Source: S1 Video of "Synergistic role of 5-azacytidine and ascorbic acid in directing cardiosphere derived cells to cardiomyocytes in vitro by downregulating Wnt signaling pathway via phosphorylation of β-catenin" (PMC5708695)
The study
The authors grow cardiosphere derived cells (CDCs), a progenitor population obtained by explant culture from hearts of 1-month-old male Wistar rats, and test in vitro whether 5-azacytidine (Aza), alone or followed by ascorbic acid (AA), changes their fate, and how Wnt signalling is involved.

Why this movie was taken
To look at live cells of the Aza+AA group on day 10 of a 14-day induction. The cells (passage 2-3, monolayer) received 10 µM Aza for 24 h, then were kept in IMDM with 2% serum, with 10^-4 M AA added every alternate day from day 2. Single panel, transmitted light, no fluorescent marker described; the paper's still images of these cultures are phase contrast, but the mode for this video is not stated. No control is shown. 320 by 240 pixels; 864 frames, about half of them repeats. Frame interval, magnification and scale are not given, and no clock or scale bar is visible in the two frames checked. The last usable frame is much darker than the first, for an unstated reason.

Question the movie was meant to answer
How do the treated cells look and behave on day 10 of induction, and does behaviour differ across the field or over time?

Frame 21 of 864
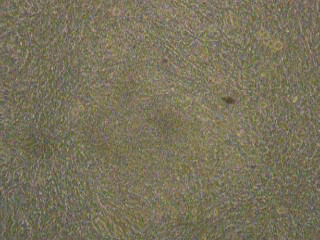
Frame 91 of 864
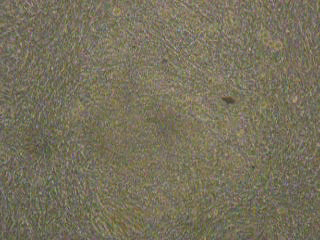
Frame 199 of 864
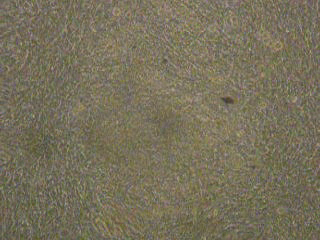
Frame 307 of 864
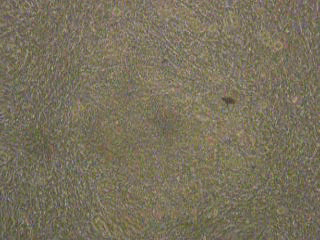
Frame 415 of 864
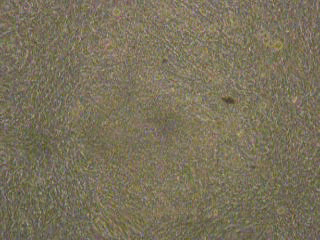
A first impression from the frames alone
One region of the treated layer beats spontaneously, about fifteen times, always toward the same centre. Seen (notes, frame-by-frame comparison): cells on all sides are drawn toward one point and released at about frames 11, 71, 119, 157, 199, 251, 312, 391, 457, 517, 573, 625, 689, 777 and 827, while the far edges stay nearly still. The contact sheets agree: the dark body sits slightly inward at 199, 518 and 690 compared with resting frames. Established: brief, repeated, fully reversed shortening needs contractile filaments and a trigger. Inference: at least some cells are functionally muscle-like. The background does not predict this for a passaged progenitor monolayer. The movie cannot separate conversion by Aza+AA from muscle cells carried over from the explant.

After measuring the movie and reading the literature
Treated heart cell layer beats in one patch
In one filmed dish, a central patch of drug-treated rat heart cells twitched inward fifteen separate times and relaxed after each twitch, which the source paper already reports as spontaneous beating; the film cannot show whether the drugs caused it.

What could not be tested comes first. There is no untreated, Aza-only or AA-only movie, and this spot was neither stained, drugged nor lineage-traced. So nothing here shows that the drugs caused the beating, or where the beating cells came from.

What is seen is clear. In one field of one culture, a central patch of the layer contracts toward one point and relaxes, at 15 of the 15 frames listed, with no extra beats. Fourteen peak far above noise in segmented optical flow. The fifteenth, at frame 573, coincides with a lasting bump of the picture; measured against frames after the bump it still matches the beat pattern almost perfectly and is nearly gone in the next sampled frame. All fifteen share one centre. Without any border correction, the borders shift by at most 0.04 px in the other fourteen beats while the layer converges, and 361 non-beat frames show no such convergence. Whole-field translation, the reader's own refutation test, is therefore excluded. An injected contraction is recovered by the same method.

Some measurements cut against the first description. The dark body is where motion is largest, not at the patch edge. The right border moves about 0.13 px, more than the other edges. The dark body alone separates only 14 of 15 beats.

The second movie, day 14, beats convergently in apparently the same field, but is sampled too sparsely to fix its rate.

The best explanation is spontaneous contraction by coupled, cardiac-muscle-like cells pulling on their neighbours. Contraction is shown; cell type is inferred from its speed and from cardiac markers raised in sister cultures, although actinin is also present in control. Origin stays open. A closely related rat study with the same two drugs saw no beating, and some heart cells beat without inducers; passaging and others' lineage tracing argue against simple carry-over.

The finding is not new. The paper's abstract, Results and video legends state it. All seven figures were viewed; none plots beating.

One weak lead remains: motion is about 2.4 times larger on day 14 with nearly the same relative spread, so 'surrounding cells synchronised' may partly be passive pulling. Two measurements speak against it: spread late in the second movie is slightly higher, and the first-pass profile also showed more distant motion there.

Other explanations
1. Stage bump, vibration or focus jump (<1% for the beats). Against: without border subtraction, raw border shift is at most 0.04 px while the centre converges in 14 of 14 beats. For: one real bump at frame 573, but it persists and the beat there is transient.
2. Codec or repeated-frame artefact (<1%). Against: irregular intervals, the same pattern each time, no convergence in 361 non-beat frames, dark-body shift by a separate method in 14 of 15.
3. Medium flow or debris (<1%). Against: the layer strains toward a fixed centre in 15 of 15.
4. Smooth-muscle or myofibroblast contraction (about 2-5%). Against: 11 of 15 beats last one sampled frame and 4 of 15 two; at the paper's 1 beat per 4 s this is roughly 0.15-0.3 s (inference), much faster than such cells normally contract (established knowledge). Untested by stain or drug.
5. Origin rival: carried-over or spontaneously maturing cardiac cells, not converted CDCs (about half). For: PMC5264617 cells beat without inducers; Aza then AA on rat CDCs gave no beating in PMC8271094. Against: discarding adherent cells and P2-3 passage; lineage tracing in PMC2745677.

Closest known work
PMC5708695 (source, opened): nearest; same movie, same beating reported. Left over from my work: only the motion map, interval spread and counts, which are measurements of a reported event, not a new finding.
PMC8271094 (opened): rat atrial CDCs at P2, Aza then AA; no beating cardiomyocytes and no sarcomeres; doses and media differ.
PMC5264617 (opened): atypically-shaped mouse heart cells beat without drugs, independent of adjacent fibroblast-like cells.
PMC2745677 (opened): lineage tracing of the cardiosphere method; bears on carry-over.
PMC4203354 and PMC6895104 (search results only): contracting labelled cardioblasts; image-correlation mapping of beating tissue.

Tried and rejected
Whole-movie PCA was dominated by the frame 573 step and gave false beats at 593-853; redone in two segments. Travelling wave: none resolvable in 14 of 14 beats. Amplitude variation as biology: rejected, sparse sampling. S2 intervals of 14 and 10 frames: rejected as aliasing; folding gives 4.67/4.89 frames with 3.5/3.4 about equally good, so the paper's 2 beats/s is neither confirmed nor contradicted. Fraction-above-half-maximum from non-iterative flow as proof of unchanged spread: rejected after the injection test showed saturation and amplitude bias. Rates in seconds: no frame interval available.

